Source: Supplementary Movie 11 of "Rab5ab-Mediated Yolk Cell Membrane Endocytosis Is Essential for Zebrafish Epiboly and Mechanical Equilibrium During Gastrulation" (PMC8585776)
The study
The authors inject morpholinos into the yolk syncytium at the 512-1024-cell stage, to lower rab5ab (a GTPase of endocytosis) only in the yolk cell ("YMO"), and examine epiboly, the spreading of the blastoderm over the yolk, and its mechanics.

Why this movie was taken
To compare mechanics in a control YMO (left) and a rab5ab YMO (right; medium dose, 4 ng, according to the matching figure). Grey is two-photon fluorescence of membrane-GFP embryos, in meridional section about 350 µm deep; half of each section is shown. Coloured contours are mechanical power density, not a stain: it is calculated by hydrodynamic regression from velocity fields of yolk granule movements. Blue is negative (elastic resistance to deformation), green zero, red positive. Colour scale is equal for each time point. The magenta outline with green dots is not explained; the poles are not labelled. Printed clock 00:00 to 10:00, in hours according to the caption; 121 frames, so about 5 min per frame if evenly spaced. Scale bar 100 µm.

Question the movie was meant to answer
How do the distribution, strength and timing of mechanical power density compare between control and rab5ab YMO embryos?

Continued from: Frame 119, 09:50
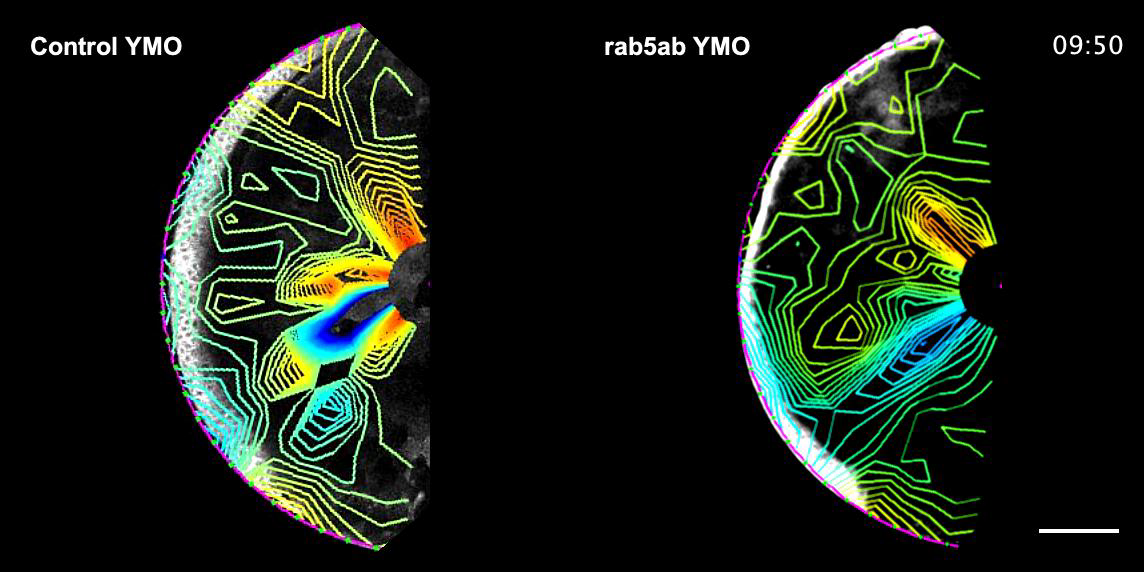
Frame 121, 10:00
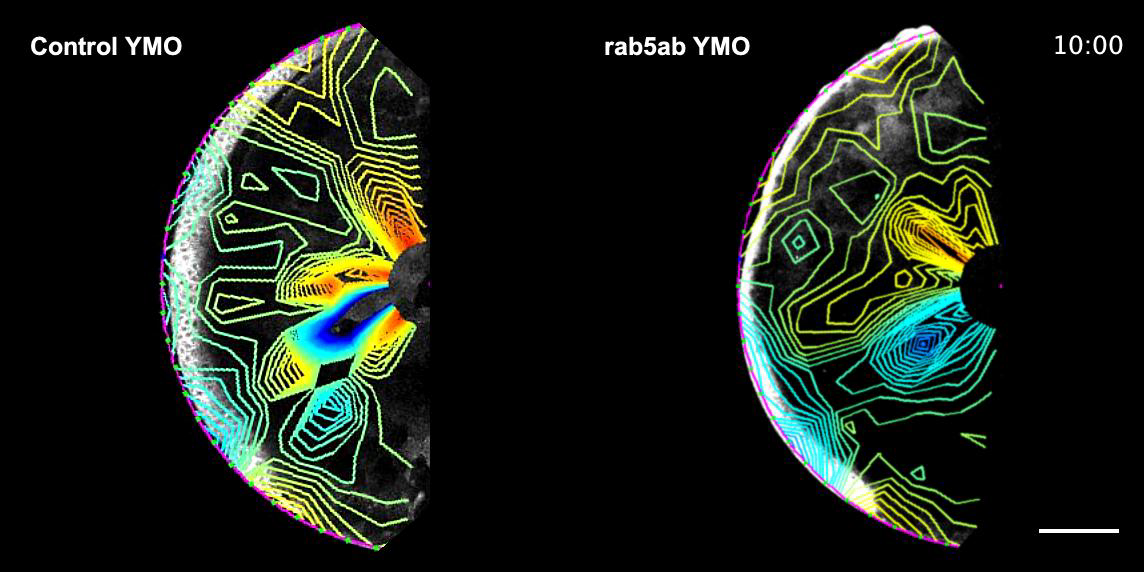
The rab5ab morphant ends the movie with its yolk still gaining mechanical activity and epiboly unfinished. Deep resistance condenses by 09:55 into a rounder, stronger focus and separates from the surface resistance, so the link I noted at 09:50 was short-lived. The surface zone also intensifies and moves up close behind the margin, so it no longer lags. The deep positive focus only changes shape. The margin advances roughly 20 µm in these 10 minutes, at least its fastest average pace so far, with positive power at and just ahead of it. Yolk cortex is probably still pulling while the trailing surface resists and the yolk recirculates inside.

Across these two embryos, lowering yolk Rab5ab leaves the late spatial layout recognisable but delays it by hours, with much weaker early equatorial and deep power. Surface power largely recovers, and deep power is still climbing. This fits yolk endocytosis helping traction build on time, probably with residual Rab5ab permitting late progress. The control's held image prevents comparison of later stages, and neither embryo is seen closing over the yolk.

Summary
The zebrafish blastoderm spreads over a yolk cell whose cortex, in other work, pulls the margin vegetally through actomyosin while macropinocytosis removes yolk membrane ahead (PMC12912265). Surface traction drags yolk granules, from whose flow power is calculated. Both margins start near the equator, but the control's cap is already thinner. The control yolk shows strong equatorial resistance by 00:00, deepening over about 20 minutes and easing from about 01:05. Power then moves to the surface around the margin (from about 00:50, strongest near 02:30) and deep into the yolk (02:15–03:45) as the blastoderm extends past the equator. The control is a held image after 03:50.

The rab5ab morphant starts with weak power. Its yolk domes into a thinning cap while the margin barely advances. Resistance builds under the cap until about 02:20, and a margin burst at 03:20–04:20 collapses. Sustained activity begins around 06:20, with resistance at the margin and positive power ahead. The margin accelerates, gaining about 30, 50, 80 and 110 µm over successive 75-minute intervals from 04:50, and deep power rises late, up to 10:00. Epiboly is still incomplete. Probably the yolk cortex pulls while surface and interior resist.

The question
The movie answers partly. In distribution, the morphant lacks the control's strong equatorial wedge (00:00–00:35) but finally shows a similar layout: surface resistance behind the margin and positive power ahead (control 03:45; morphant from 07:20), and a deep pair that takes the control's order only from about 08:10. In strength, its power is much weaker for hours (00:00, 02:30, 04:50), except for the 03:40–04:05 burst, which matches the control's surface zones. Surface power later approaches the control's, whereas deep power is weaker at matched margin position (about 09:10) and then narrows the gap. In timing, it reaches the control's last recorded margin position about five hours later.

Limits are one half-section of one embryo each, unequal cap thickness at the start and no control after 03:50. In a companion movie of the same study, a medium-dose morphant advances unevenly on its two sides and slows rather than accelerates, so the late recovery here may not be general. Power combines stress and deformation rate, so reduced traction cannot be separated from slower flow, and endocytosis isn't shown.

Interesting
1. A resistance–driving pair follows the margin in both embryos (control 03:45; morphant 07:20–10:00). It could mark yolk cortex pulling ahead of stretched, trailing surface. The pattern is fairly secure, the cause less so. Image yolk myosin and endocytosis together, and laser-cut the cortex ahead and behind.

2. The morphant's yolk domes and its cap thins by roughly 40% near the animal pole through 02:30, while its margin gains only about 25 µm. Cap rearrangement may therefore run partly independently of yolk traction. I'm moderately sure, since the caps differ in thickness from the start. Track deep-cell intercalation in stage-matched morphants, with yolk-restricted Rab5ab rescue.

3. The morphant's early burst is as strong as the control's surface power yet stalls with only some 20 µm gained by 04:50, whereas later sustained power accompanies acceleration. Traction may need to persist, or the margin to pass the equator, before power yields movement. This is tentative: acceleration could reflect geometry or cap thinning. Measure cortical tension and margin speed across Rab5ab doses, and use optogenetic control of yolk contractility before and after the equator.

